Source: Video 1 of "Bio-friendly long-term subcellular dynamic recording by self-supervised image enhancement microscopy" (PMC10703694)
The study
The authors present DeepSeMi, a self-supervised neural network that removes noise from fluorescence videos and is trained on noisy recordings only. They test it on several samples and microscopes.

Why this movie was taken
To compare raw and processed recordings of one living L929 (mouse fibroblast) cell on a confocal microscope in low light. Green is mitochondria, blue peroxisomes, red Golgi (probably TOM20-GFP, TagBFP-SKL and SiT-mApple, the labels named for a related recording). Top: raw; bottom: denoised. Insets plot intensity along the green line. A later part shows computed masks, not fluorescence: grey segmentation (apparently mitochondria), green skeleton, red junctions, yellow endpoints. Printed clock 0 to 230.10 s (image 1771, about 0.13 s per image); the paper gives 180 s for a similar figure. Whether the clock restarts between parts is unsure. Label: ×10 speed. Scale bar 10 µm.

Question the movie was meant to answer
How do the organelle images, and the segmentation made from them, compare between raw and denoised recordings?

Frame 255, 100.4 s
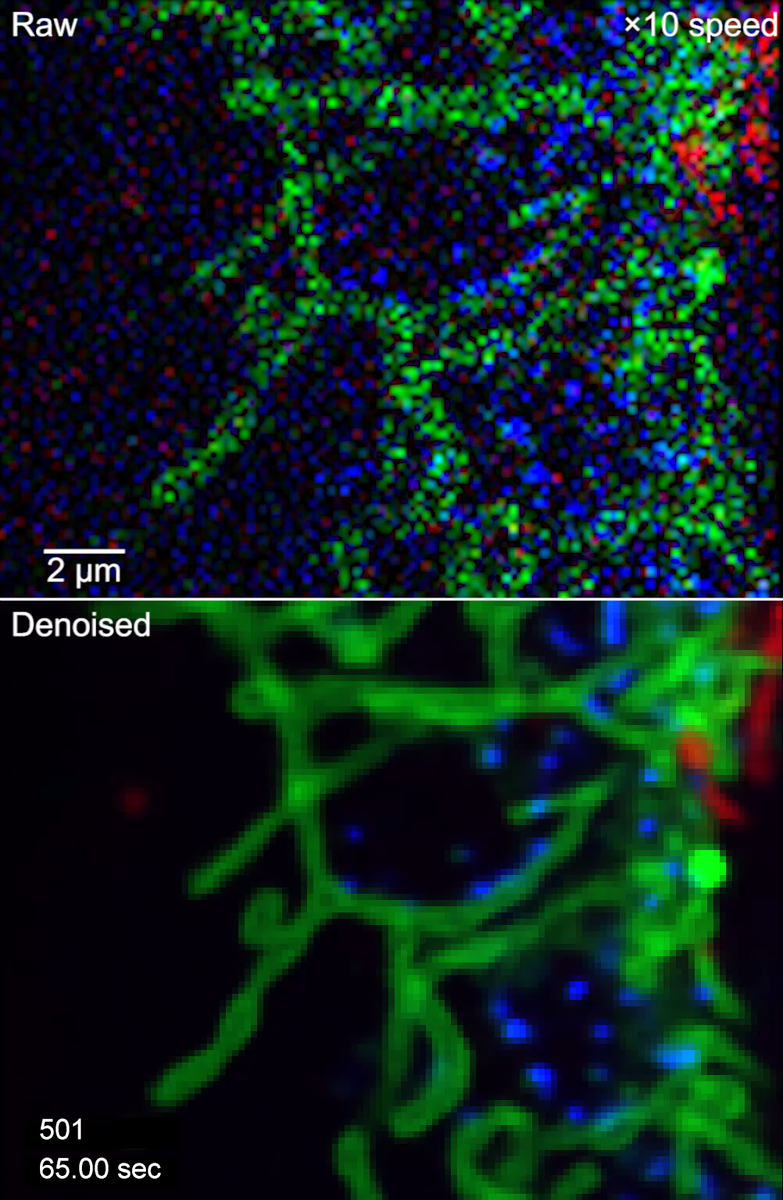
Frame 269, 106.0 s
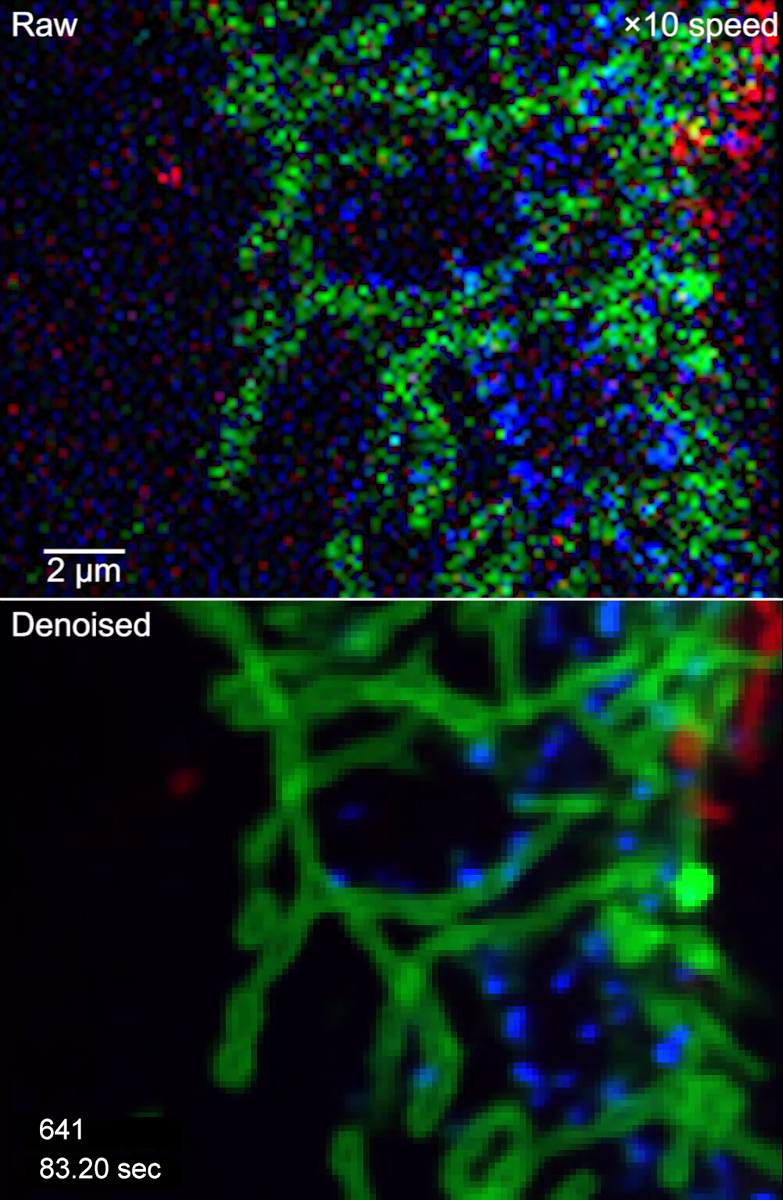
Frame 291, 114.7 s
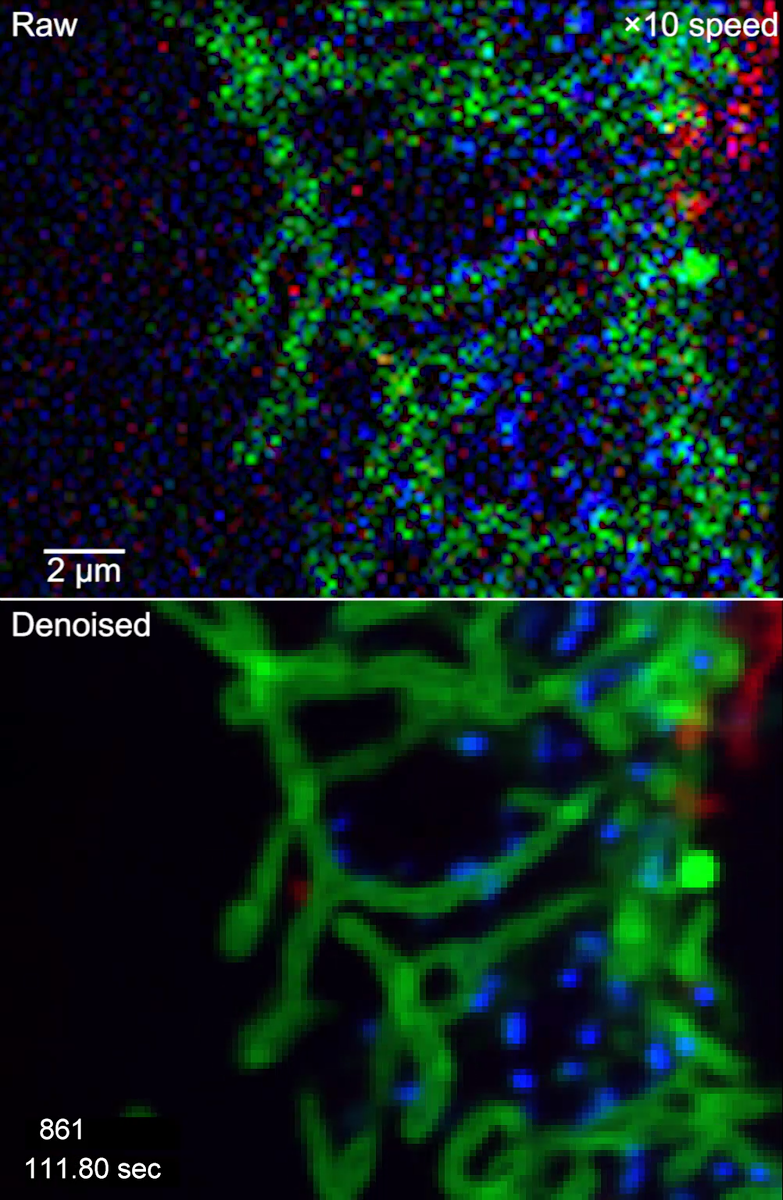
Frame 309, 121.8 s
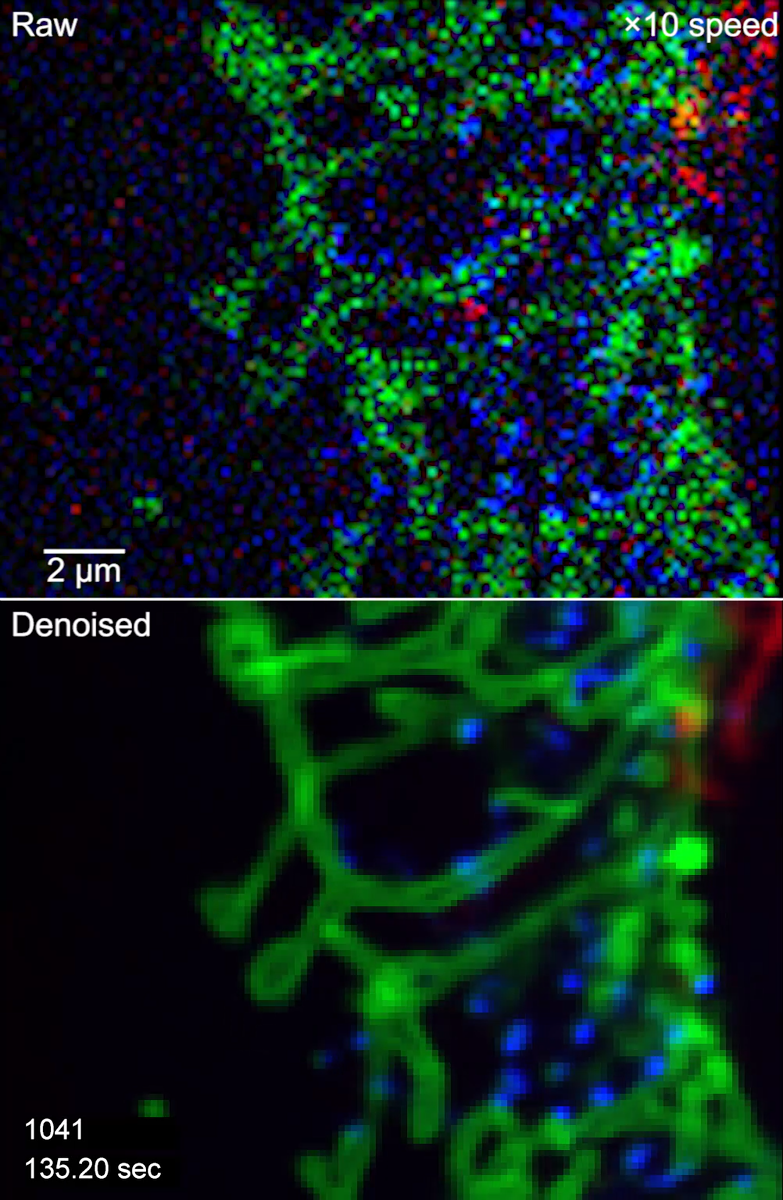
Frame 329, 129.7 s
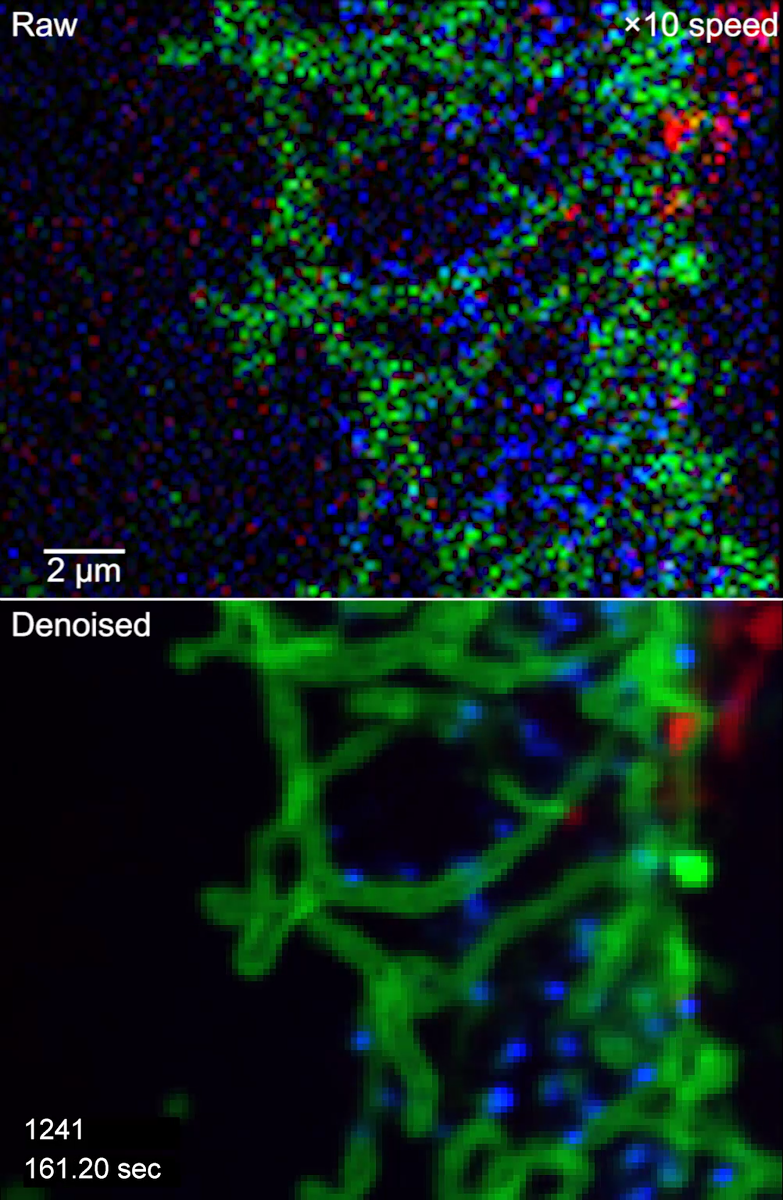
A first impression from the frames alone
The denoised panel weakens or smears the fast Golgi-marker carrier while raw still shows it. Seen: near 80 s on the clock, the denoised punctum becomes a faint streak. Near 135 s, clustered raw signal beside the junction has almost no denoised counterpart, yet the punctum is clear again once it stalls. Inference: a network that draws on neighbouring images could preferentially suppress small objects that move far between images. Transport would then be under-represented, and only paused carriers would look real. This is a biological bias as well as a technical one, because it hides the fastest part of the traffic.

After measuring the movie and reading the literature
Noise-removing network smears one fast Golgi-marker carrier
In a showcase movie of a noise-removing neural network, one small Golgi-marker carrier still visible in the noisy recording became a faint streak or pair of ghosts in both of its long runs, and sharpened when it stopped, apparently because the cleaned image mixes a few seconds of recording.

The decisive test, passing puncta of known speed through the trained network, could not be run, so what follows establishes an appearance in one carrier and only infers its cause.

The enlarged part of this movie follows one small Golgi-marker carrier that alternates between stalls and runs at about 0.7 µm/s. The first reader said the denoised panel weakens or smears it during runs while raw still shows it. This holds in both long runs (2 of 2). In run 1 the denoised peak is 16, against about 50 in the stalls on either side, while raw falls less (46 against 72 and 55). In run 2 the denoised peak drops from 24 to 15 and raw does not drop, though raw scatter is large. All 15 fast frames have a denoised peak below 24; slow frames average 40. The raw cluster at 135 s is real: 0 of 45 control frames reach it. A lasting dimming near 118 s appears in both panels and so is probably a change in the object.

The signal is mainly spread, not removed. The denoised carrier lengthens from about 0.7 µm to 2.3-2.8 µm in run 1. Its integrated signal is unchanged in run 2 and may fall by a quarter in run 1, where raw falls too. The denoised frame also shows where the carrier will be next: in 8 of 10 directed steps its own position is dimmer than its neighbours, more than simulated uniform smear gives. The minimum lies half a frame late, so a blind spot centred on the current image is not demonstrated. Mitochondria and peroxisomes show mixing with frames 1.3 s away as a whole, and the pooled blind-spot architecture makes this plausible. Averaging during video making is not excluded.

Generality is not shown. In 81 peroxisome tracks denoised brightness falls slightly with speed, but raw does too, and almost none move as fast as the carrier. In MOESM3 and MOESM9 cell 3, whose frames are further apart, smear is small or absent, as a window limited in images would give, but no other carrier was tested. That fast traffic is under-represented therefore remains untested.

The paper claims no loss of spatiotemporal resolution, yet its Fig. 1h shows SNR falling from about 16 to 12 dB with simulated speed. Figures 1, 2, 3 and 5 show no carrier smear; the supplementary figures on speed were unavailable. SUPPORT already reports motion artefacts for related denoisers. What remains new is a single-carrier example in DeepSeMi's own movie: a caution to check fast events against raw images.

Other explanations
1. Raw cluster is chance noise: 0 of 45 control frames reach it, and it lies on the track. 0.02.
2. Carrier really dims or leaves focus while running: raw falls modestly in run 1 and not in run 2 (but scatter is large), and dimming does not make doublets. 0.04 as main cause. A separate lasting dimming at 117-118 s appears in BOTH panels (raw 55 to 28; denoised 51 to 24).
3. Blur within one 0.13 s image: about 0.1 µm at this speed. 0.01.
4. Time offset between panels: it cannot stretch a spot, but a small denoised lead fits the minimum at +0.5 frame and the red correlation 0.97, 0.98, 1.00 at -1, 0, +1. 0.25 as contributor.
5. Averaging or blending when the video was made, or decimated network input: not excluded. Lobes near t±1 suit it; brightness at -0.5 frame as high as at -1 does not suit pure decimation, and MOESM3 shows only weak mixing between frames. 0.3.
6. Nonlinear suppression of faint moving objects (the first reader's emphasis): not needed in run 2; possible in run 1. 0.2 as an addition.
7. Display scaling: denoised peaks are far from saturation; raw pixels may clip, understating raw. 0.03.

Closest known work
PMC10555843, SUPPORT (opened): nearest. Reports motion-induced artefacts of DeepCAD-RT and PMD in a worm moving faster than imaging, and attenuated brief voltage spikes. Same kind of failure; different networks and objects. Left as new: the same kind of failure seen in DeepSeMi's own showcase movie, for 1 carrier, with past-and-future doublets.
PMC10703694 (opened; source): Fig. 1h shows the speed cost in simulation, not streaks of a real carrier.
PMC10766531, SRDTrans (opened): temporal-redundancy methods distort fast activity; fast objects tested in simulation.
PMC9931589, DeepCAD-RT (opened): states that adjacent frames must carry nearly the same signal.
PMC12552699, FAST, and PMC12749375, LF-denoising (not opened; abstracts): motivated by over-smoothing or lost temporal resolution.

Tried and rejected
Chance noise for the 135 s cluster: rejected. Wholesale loss: not supported by threshold-free integrals; a thresholded integral exaggerated it and was replaced. Frozen frames: none within the zoomed part. Deconvolving a temporal kernel: unstable, not relied on. A check selected steps in a way that could favour mislocated points, so a check repeated it on directed steps with a uniform-smear null: effect kept, 8 of 10, but minimum at +0.5 frame, which weakens the blind-spot cause. The null used the same carrier and assumes linear paths between frames, so it is not an independent test. Peroxisomes as independent objects (81 tracks): inconclusive, raw also falls. Red lag index inconsistent. Automatic path wrong in some frames (264-266, 310, 312); kymograph ends near the Golgi unreliable. MOESM9 cells 1-2: cell 1 green and cell 2 red registered poorly; cell 2 green gave a small excess (0.955 vs 0.926) and cell 1 red none (0.884 vs 0.901).

